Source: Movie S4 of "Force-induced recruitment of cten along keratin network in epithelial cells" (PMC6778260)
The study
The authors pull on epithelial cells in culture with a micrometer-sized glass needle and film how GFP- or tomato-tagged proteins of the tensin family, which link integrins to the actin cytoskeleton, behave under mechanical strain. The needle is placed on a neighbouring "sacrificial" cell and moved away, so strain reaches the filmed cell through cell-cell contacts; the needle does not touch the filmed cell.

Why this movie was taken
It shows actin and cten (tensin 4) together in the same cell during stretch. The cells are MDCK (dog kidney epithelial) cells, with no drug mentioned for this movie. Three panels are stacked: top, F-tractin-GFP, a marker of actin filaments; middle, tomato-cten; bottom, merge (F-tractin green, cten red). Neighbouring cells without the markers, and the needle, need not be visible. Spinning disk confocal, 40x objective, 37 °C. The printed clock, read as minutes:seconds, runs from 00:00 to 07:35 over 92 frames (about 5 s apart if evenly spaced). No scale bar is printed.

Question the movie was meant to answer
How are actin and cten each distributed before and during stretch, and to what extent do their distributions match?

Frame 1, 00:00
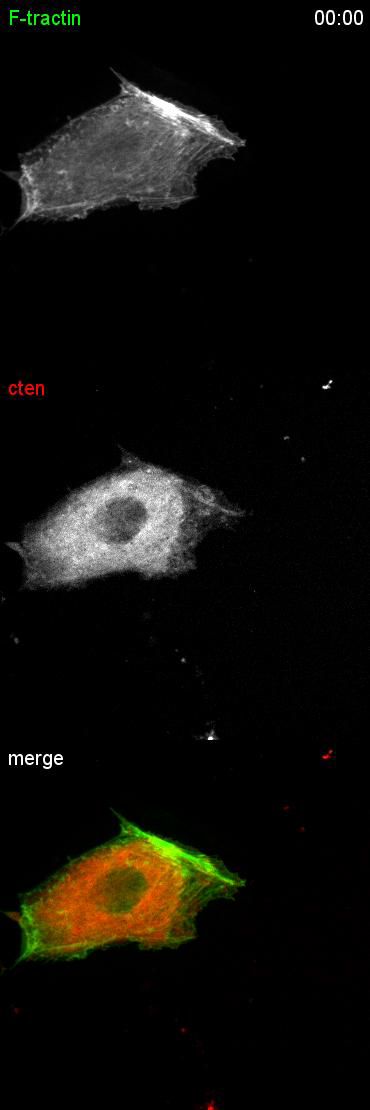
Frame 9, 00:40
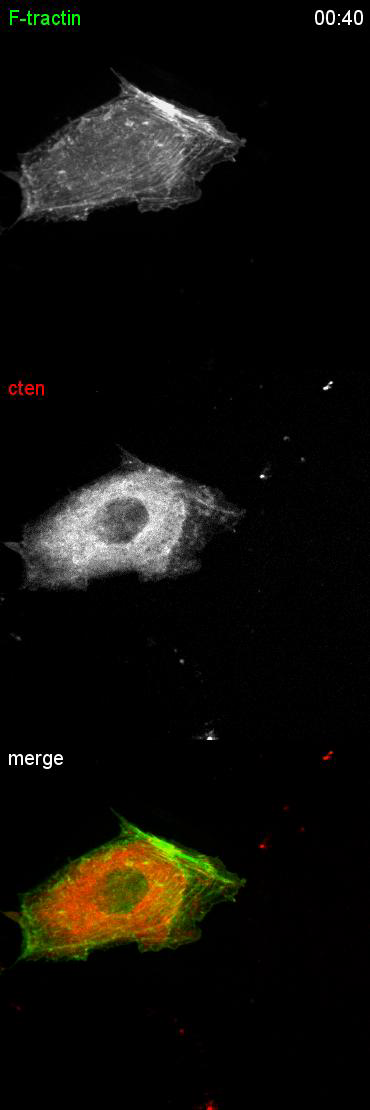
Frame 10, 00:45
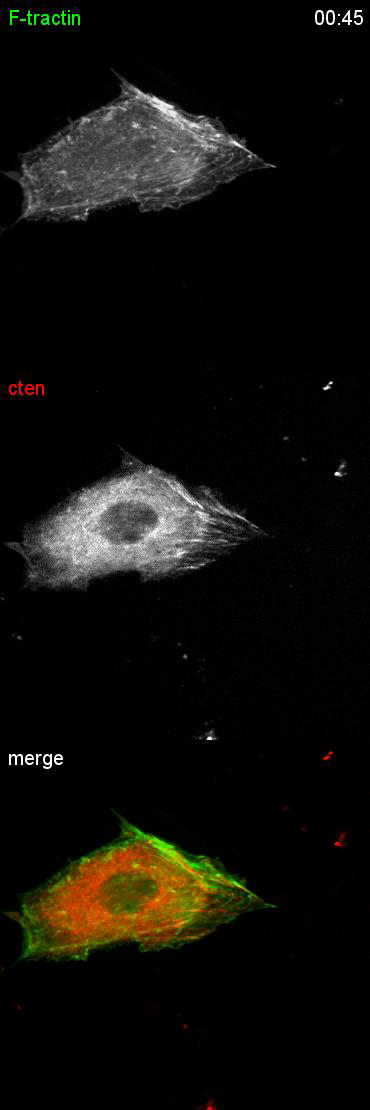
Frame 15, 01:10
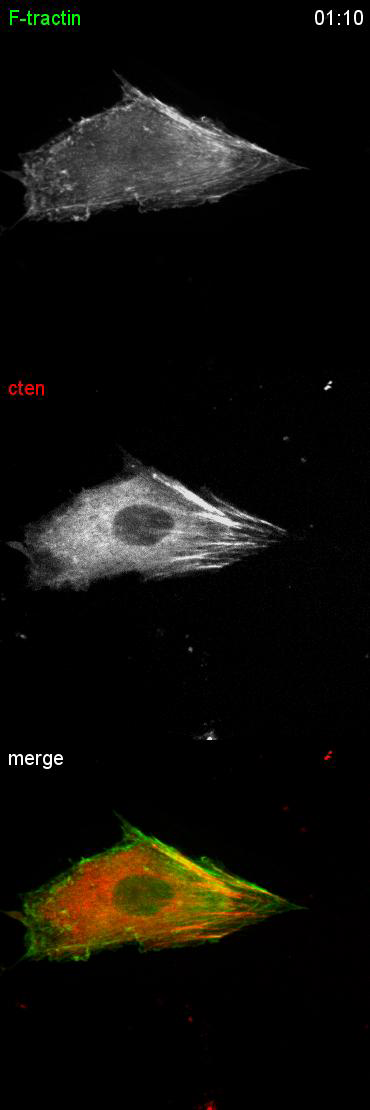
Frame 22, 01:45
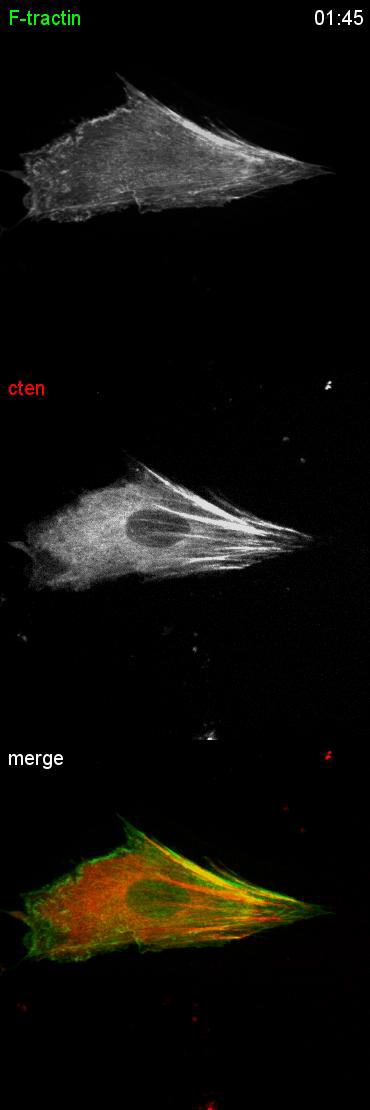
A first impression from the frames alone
Rear half lengthens about as much as the front half, yet cten strands form almost only in front. Seen: the nuclear centre stays near mid-length. By rough reading of the sheets, the far-end-to-nucleus and nucleus-to-tip distances each grow by about half. Thick cten strands nevertheless run from the pulled tip and stop over or beside the nucleus. This weakens the summary's idea that the rear simply carries less strain, at least at the scale of half a cell. Inference: cten may read filament tension or coupling to the pulled junction, not cell elongation. The rear load may pass to actin and substrate adhesions, or the nucleus may act as a mechanical junction between two networks.

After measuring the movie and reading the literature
Equal stretch, unequal cten, in two cells
In two filmed cells pulled from one end, some material just behind the nucleus stretched as much as material in front of it, yet the strain-responsive protein cten lined up on fibres mostly on the pulled side; why is untested.

No force was measured in any movie, so the cause of what follows is untested.

When one end of an MDCK cell is pulled, cten gathers on fibres. The first reader noted that the rear of this cell lengthens as much as the front while cten strands form almost only in front. The lengths hold: far end to nuclear centre grows 53%, nuclear centre to tip 48%. The front leads, +19% against +2% one frame into the pull, and they converge by about frame 33. Strand contrast rises more than threefold in front and not behind the nucleus, where planted strands of strong amplitude would be seen and weak ones would not.

The rear half is not one material. Far-rear actin texture moves 1-4 px while the nucleus moves about 50; rear lengthening sits in a band behind and under the nucleus, stretched about 75%. So the half-cell argument was too coarse, and the far rear really is spared. Yet at stretch 0.6-1.0 relative cten contrast is 0.09 just behind the nucleus and 0.73 in front. At higher stretch the front does not rise above its pre-pull value.

Movie 7 labels keratin. Where keratin is visible and similarly stretched, cten contrast is 6.7 behind the nucleus and 39 in front, rising gradually across it. Three results weaken this: unmatched, front keratin stretched more (0.99 against 0.45 just behind); relative contrast in the far rear equals the front (0.25 each); and many front points lack strands. Keratin is also more bundled in front.

The mismatch therefore appears in two of two cells where strain could be matched, or two of six movies seen. Movie 5 shows the ordinary case: rear +16%, front +117%. Fig. 2A shows strands passing the nucleus to the far edge, so it is not a rule.

My inference is that cten reports filament load, which converges on the pulled junction and leaks rearward. One cytochalasin-treated cell, with strands reaching the rear edge, fits but was pulled differently. The strongest rival is slack: a curved mesh can lengthen by straightening.

The paper reports that strands often end mid-cell or at the opposite contact, and measures only whole-cell stretch. The nearest idea is anisotropic filament stress read by desmoplakin tension sensors. What is left as new is the comparison at matched local stretch, in two cells, after a small search. A tension readout with pulls from both ends would decide it.

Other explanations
1. Filament slack or realignment (about 25%): a curved keratin mesh behind the nucleus lengthens by straightening without tension. For: mesh behind, parallel bundles in front, by eye. Untested: mesh tracking cannot separate straightening from filament strain.
2. Strain rate or history (about 10%): front gained +19% in the first pulled frame, rear +2%. Against: rear stays above +40% for minutes with no strong strand.
3. Rear carries less strain (about 10% as a full account): true of the far rear, of movie 5 and of the unmatched average in movie 7. Against: matched bins still differ.
4. Detection or focus (about 8%): planted strands show that amplitude 45-60 would be seen; in movie 7, 60 gave 38, 30 gave 20, 15 gave 11 on a background of 9. Weak strands and other planes remain open.
5. Nucleus as a mechanical junction between two networks (about 2%): against, the change is graded over the nucleus, and strands pass it in Fig. 2A and movie 6.
The first reader's own refuter (nucleus slides while rear hardly stretches) is half met: the far rear and lower edge are pinned, but tracked actin (main) and keratin (movie 7) just behind the nucleus do stretch.

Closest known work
Nearest on the system: PMC6778260 (source, opened): same cells; cten on stretched keratin, strands often ending mid-cell; whole-cell stretch only.
Nearest on the idea: PMC6290003 (opened at passages): desmoplakin tension sensors in MDCK cells and keratinocytes; loading depends on magnitude and orientation of external deformation, and intermediate-filament stress 'can be highly anisotropic at the level of single cells'. It reads junctions, with no cten and no front/rear comparison at matched network strain.
PMC12308074 (opened): nucleus and cytoplasm share strain unequally in stretched epithelia, through LINC; uniform substrate stretch.
PMC10627833 (opened): laminin-integrin beta4-keratin link shields the nucleus; a possible load sink.
PMC13557058: abstract opening seen only; the attempt to open it returned an unrelated paper.
Left as new: cten contrast compared at matched local stretch in front of and behind the nucleus, in two cells.

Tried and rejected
Nuclear centre alone as the measure of rear strain: replaced by edges and texture tracking, because the rear is not uniformly stretched. Whole-field correlation of stretch with cten ridge: -0.03 main, 0.10 movie 7; it neither supports strain dependence nor tests the mismatch well, since points overlap. Far-rear relative contrast in movie 7 equals front (0.25 each) and goes against the reading unless edge inflation explains it. Cten-texture tracking is less exact than actin. Movie 6 strand extent is by eye. Movie 5 nuclear edges are noisy. The tip measure in movie 7 failed by including a neighbour, so the edge at nuclear rows was used. Some front tracks fail the round trip. The main movie shows no keratin. Not run: strain matching in movies 1, 3, 5, 6; movies 2, 8, 9, 10.

